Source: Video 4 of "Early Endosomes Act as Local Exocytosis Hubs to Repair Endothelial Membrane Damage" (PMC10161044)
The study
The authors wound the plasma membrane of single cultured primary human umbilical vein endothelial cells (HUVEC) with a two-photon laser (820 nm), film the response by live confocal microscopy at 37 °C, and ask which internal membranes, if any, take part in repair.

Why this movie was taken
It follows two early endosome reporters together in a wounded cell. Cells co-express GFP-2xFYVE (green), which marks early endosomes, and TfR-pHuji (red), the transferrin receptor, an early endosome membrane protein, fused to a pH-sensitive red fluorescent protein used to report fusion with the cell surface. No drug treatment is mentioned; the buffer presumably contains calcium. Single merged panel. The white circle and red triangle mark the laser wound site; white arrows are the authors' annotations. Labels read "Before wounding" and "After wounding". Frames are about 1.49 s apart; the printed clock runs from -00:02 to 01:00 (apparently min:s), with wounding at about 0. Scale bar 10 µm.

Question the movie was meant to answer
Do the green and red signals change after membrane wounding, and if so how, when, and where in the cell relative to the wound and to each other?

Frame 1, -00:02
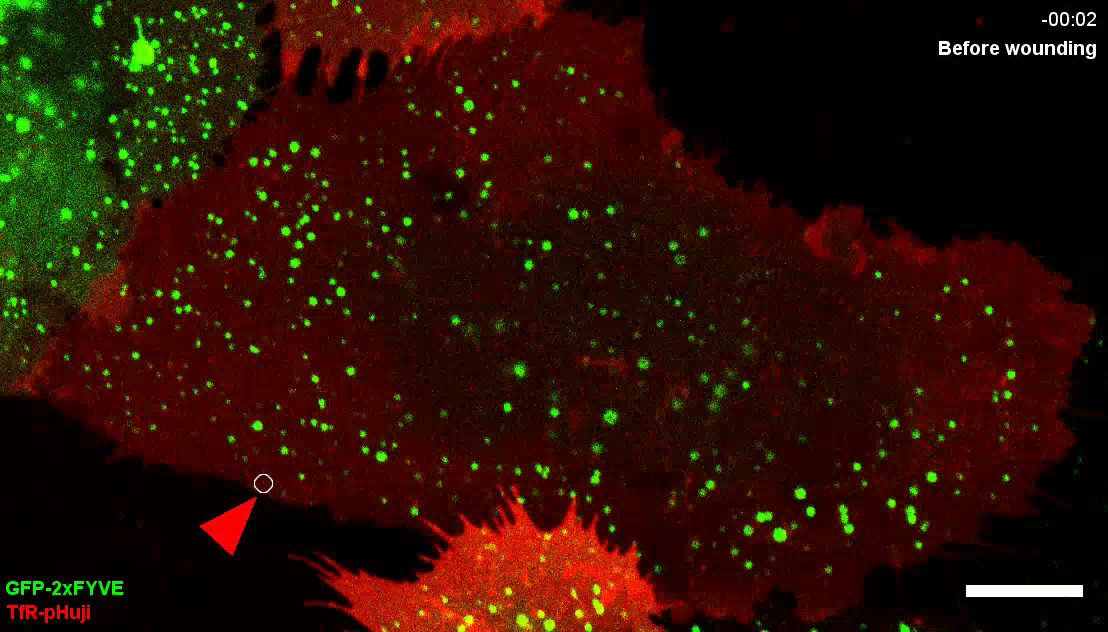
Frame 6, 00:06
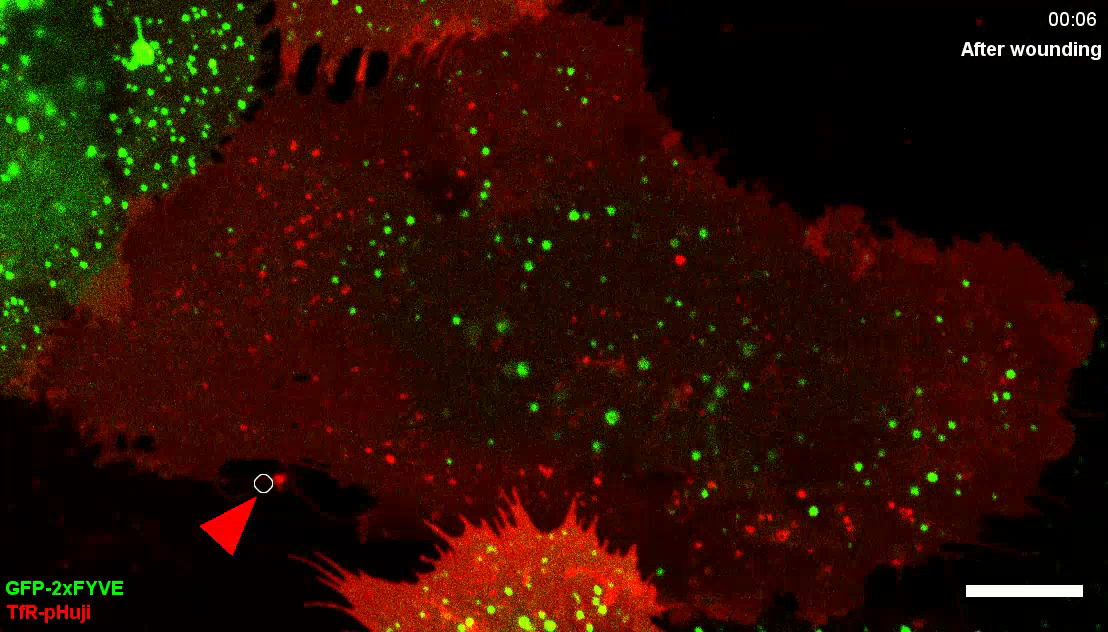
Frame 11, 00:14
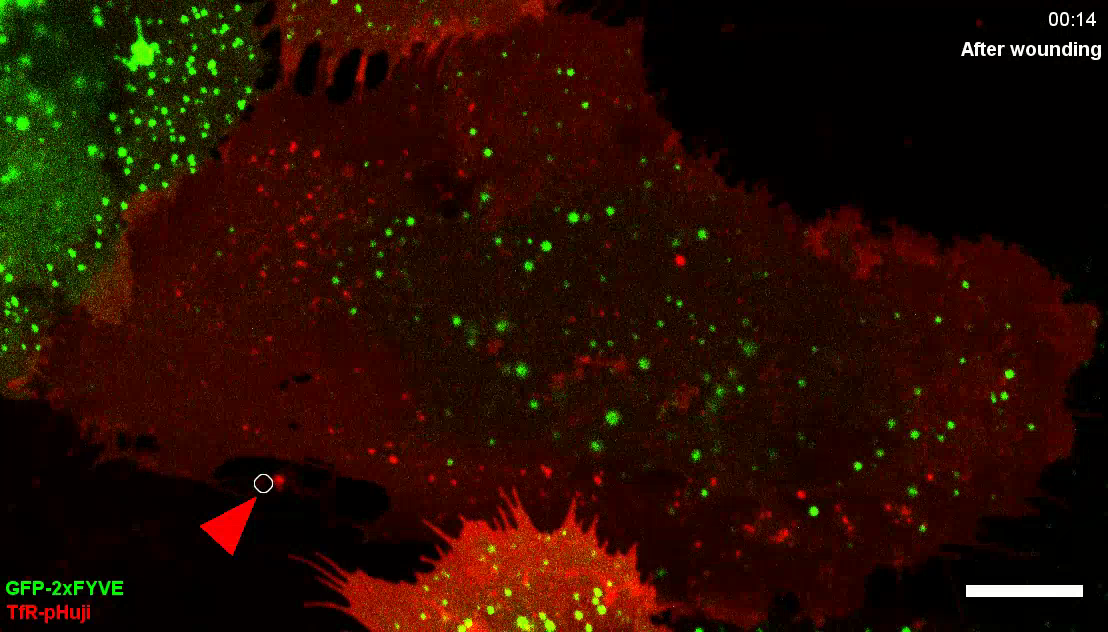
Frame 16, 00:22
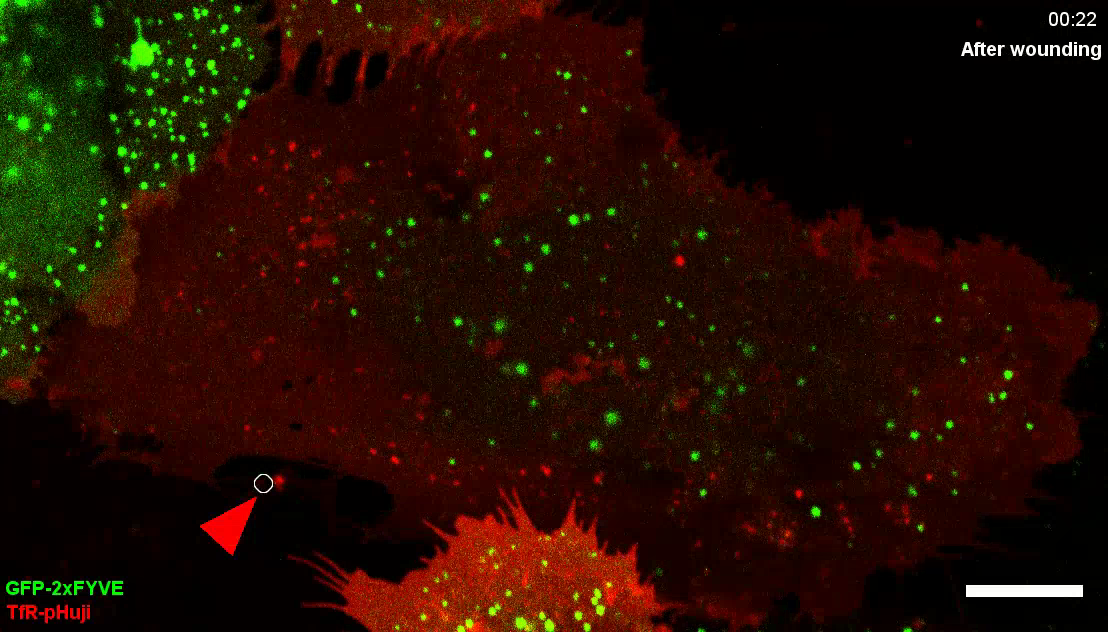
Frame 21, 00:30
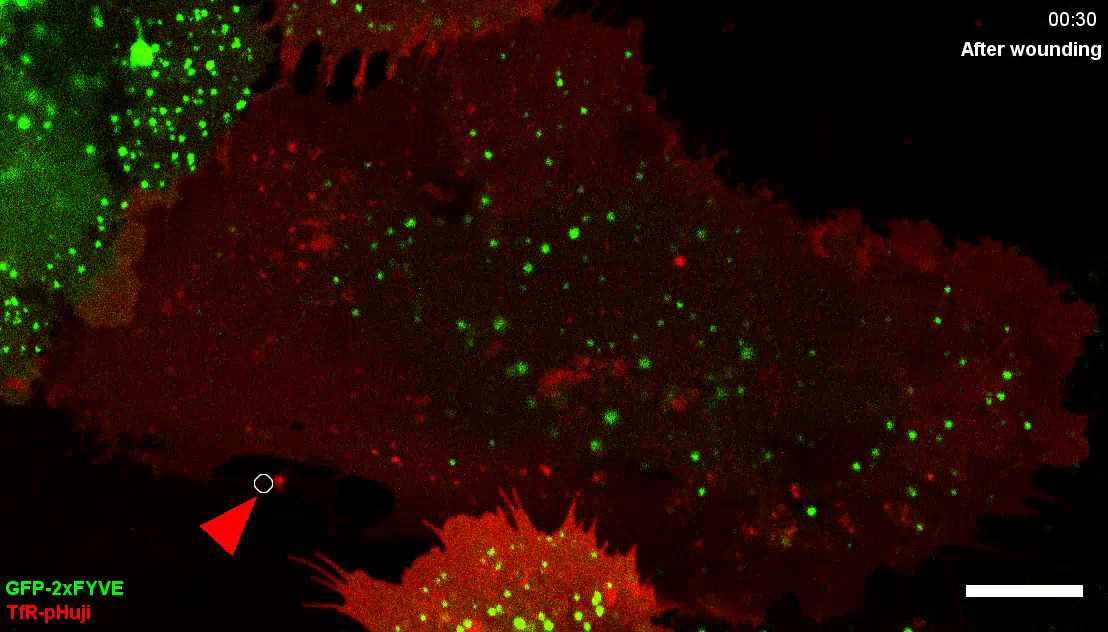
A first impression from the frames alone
TfR-pHuji brightens before GFP-2xFYVE leaves, so two steps of endosome conversion separate in time. Near the tear, FYVE loss and pHuji gain fall within one frame. In the distant cluster, endosomes are FYVE-only at 00:01, several are double-positive at 00:03, and most are pHuji-only by 00:04. Lumen neutralisation or pore opening therefore seems to come about one frame before FYVE release. That fits a pore opening first and PI3P then diluting into, or being hydrolysed at, the plasma membrane. It fits less well with calcium stripping FYVE first. Near the tear the steps may be truly faster or simply unresolved. The order separates fusion-driven loss of endosome identity from loss of PI3P that merely accompanies fusion.

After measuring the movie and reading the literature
Endosomes seen red and green before green fades
In one wounded cell, 6 of 12 distant endosomes that switched labels were caught glowing in both the red "opened to the outside" signal and the green identity label, but the movie cannot show whether red truly comes first or was simply recorded slightly later than green.

The first reader's observation holds in one cell. In the distant lower cluster, 12 endosomes switch between frames 3 and 5. In frame 4, 6 of 12 carry both colours, 5 are already red with little green left, and 1 is still green (images). Two keep at least 90% of their displayed green with red at plateau; three more have 38-52% green with full red. Close to the wound 0 of 32 clear converters is double-positive and 30 are red-only in the first frame after wounding. Drift is negligible, and the red bleed at green spots before wounding is well below the later gain.

The step to 'pore first, PI3P second' fails for want of its key test: which channel was recorded first. If green is scanned before red, endosomes that fuse between the scans look exactly like this, and about half of a frame's events should, as seen. The same offset would hide a short loss of green before red. The Methods passages read do not state the channel mode. Motion in a neighbouring cell hints that red is recorded later, but the positive control was weak. Clipping of the brightest green spots adds doubt.

Some measurements go against a general red-first rule. Three of 53 converters lost green with red late; one endosome at (565,749) dimmed in frame 4 and reddened only in frame 7; and 42 spots lost green with no red above threshold, perhaps because they held little receptor. The 16-event list requires a later red gain, so its lack of green-first cases is partly a product of selection.

There is one further visible event. As the cluster converts, a green cloud appears around it and halves by the next frame, and haze rises near the wound and decays over about 20 s. A brief cloud was also measured at one site in s010. This is seen; whether the reporter spreads in the membrane or the cytosol is untested, as the fitted width does not grow.

The source paper calls the exchange concomitant and plots counts, with no order in the passages and figures read. Nearest known is dispersal of Rab5 at injury-triggered endosome exocytosis (PMC10667805), with Rab27 leaving after granule fusion as a parallel (PMC7444259). A real red lead would be a new instance of that familiar sequence. I give 0.50 to sampling order and 0.35 to a real sub-second lead; fast simultaneous imaging, or the track metadata, would decide.

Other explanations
1. Real lag, pore first (0.35): evidence above; not separable from channel order here.
2. Calcium strips FYVE first (0.08): 3 of 53 converters have green lost and red late (red signals weak), one clearly late at (565,749), and 42 spots lost green with no detected red (these may be dim or TfR-poor). Against as the general rule: 30 of 32 near and 13 of 21 far are already red when green is gone. The source text says histamine-evoked calcium does not remove 2xFYVE spots. A stripping lead shorter than the channel offset would be hidden if red is scanned later.
3. Neutralisation or rupture without fusion (0.04): the supplement text reports low-pH quench of TfR-SEP clusters (Fig. S12A), which argues for surface exposure.
4. Clipping, compression or bleed as the whole cause (0.03): pre-wound red at green spots is about 13-20 counts, while the double-positive cluster spots gain about 34-70. Clipping can still exaggerate retained green.
Fate of the reporter (membrane dilution, hydrolysis, cytosolic release): untested. The cloud's sigma stays 1.1-1.4 µm without widening, and in s010 it is largely gone in one frame, so it does not prove membrane diffusion.

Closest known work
Nearest opened: PMC10667805 (passages), injury-triggered early endosome exocytosis in TIRF, where Rab5-GFP peak falls while total intensity stays raised. Same: a cytosolic-face endosome marker disperses at fusion. Differs: Rab5, and no paired pH reporter order in the passages read.
PMC10161044 (source, opened): same conversion, called concomitant.
PMC7444259 (opened, passages): at MMP-9 granule fusion, Rab27 diffuses away after fusion and lipid sensors are enriched briefly. Same general order; different organelle; no FYVE/PI3P passage returned.
Abstract only: PMC10613218, PI3P to PI4P conversion before multivesicular endosome exocytosis, the opposite order on another compartment; PMC8946653, PI3P depletion releases FYVE modules.
Left as new: only a possible sub-second red-before-FYVE order and the local green cloud, both unproven as mechanism.

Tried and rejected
- Channel order from centroid lag in a moving neighbour: leans red-later, but the one-frame positive control gave 0.19 instead of about 1. Not decisive.
- Channel order from time-shifted correlation: small positive asymmetry even where red is mostly bleed or codec. Not decisive.
- Scan-line cuts through single endosomes: none visible; not informative at this resolution.
- Diffusion fit of the cloud: no widening, and the same fit gives non-zero amplitude in frame 3 and late frames, so residual spots and bleed contaminate it. Rejected as a mechanism test.
- VAMP2-SEP/TfR-pHuji movie as a channel-order control: not found; file labels do not match legends and the opened candidates were tomograms. Could not be run.
- Single-endosome timing below 1.49 s: cannot be done with these data.

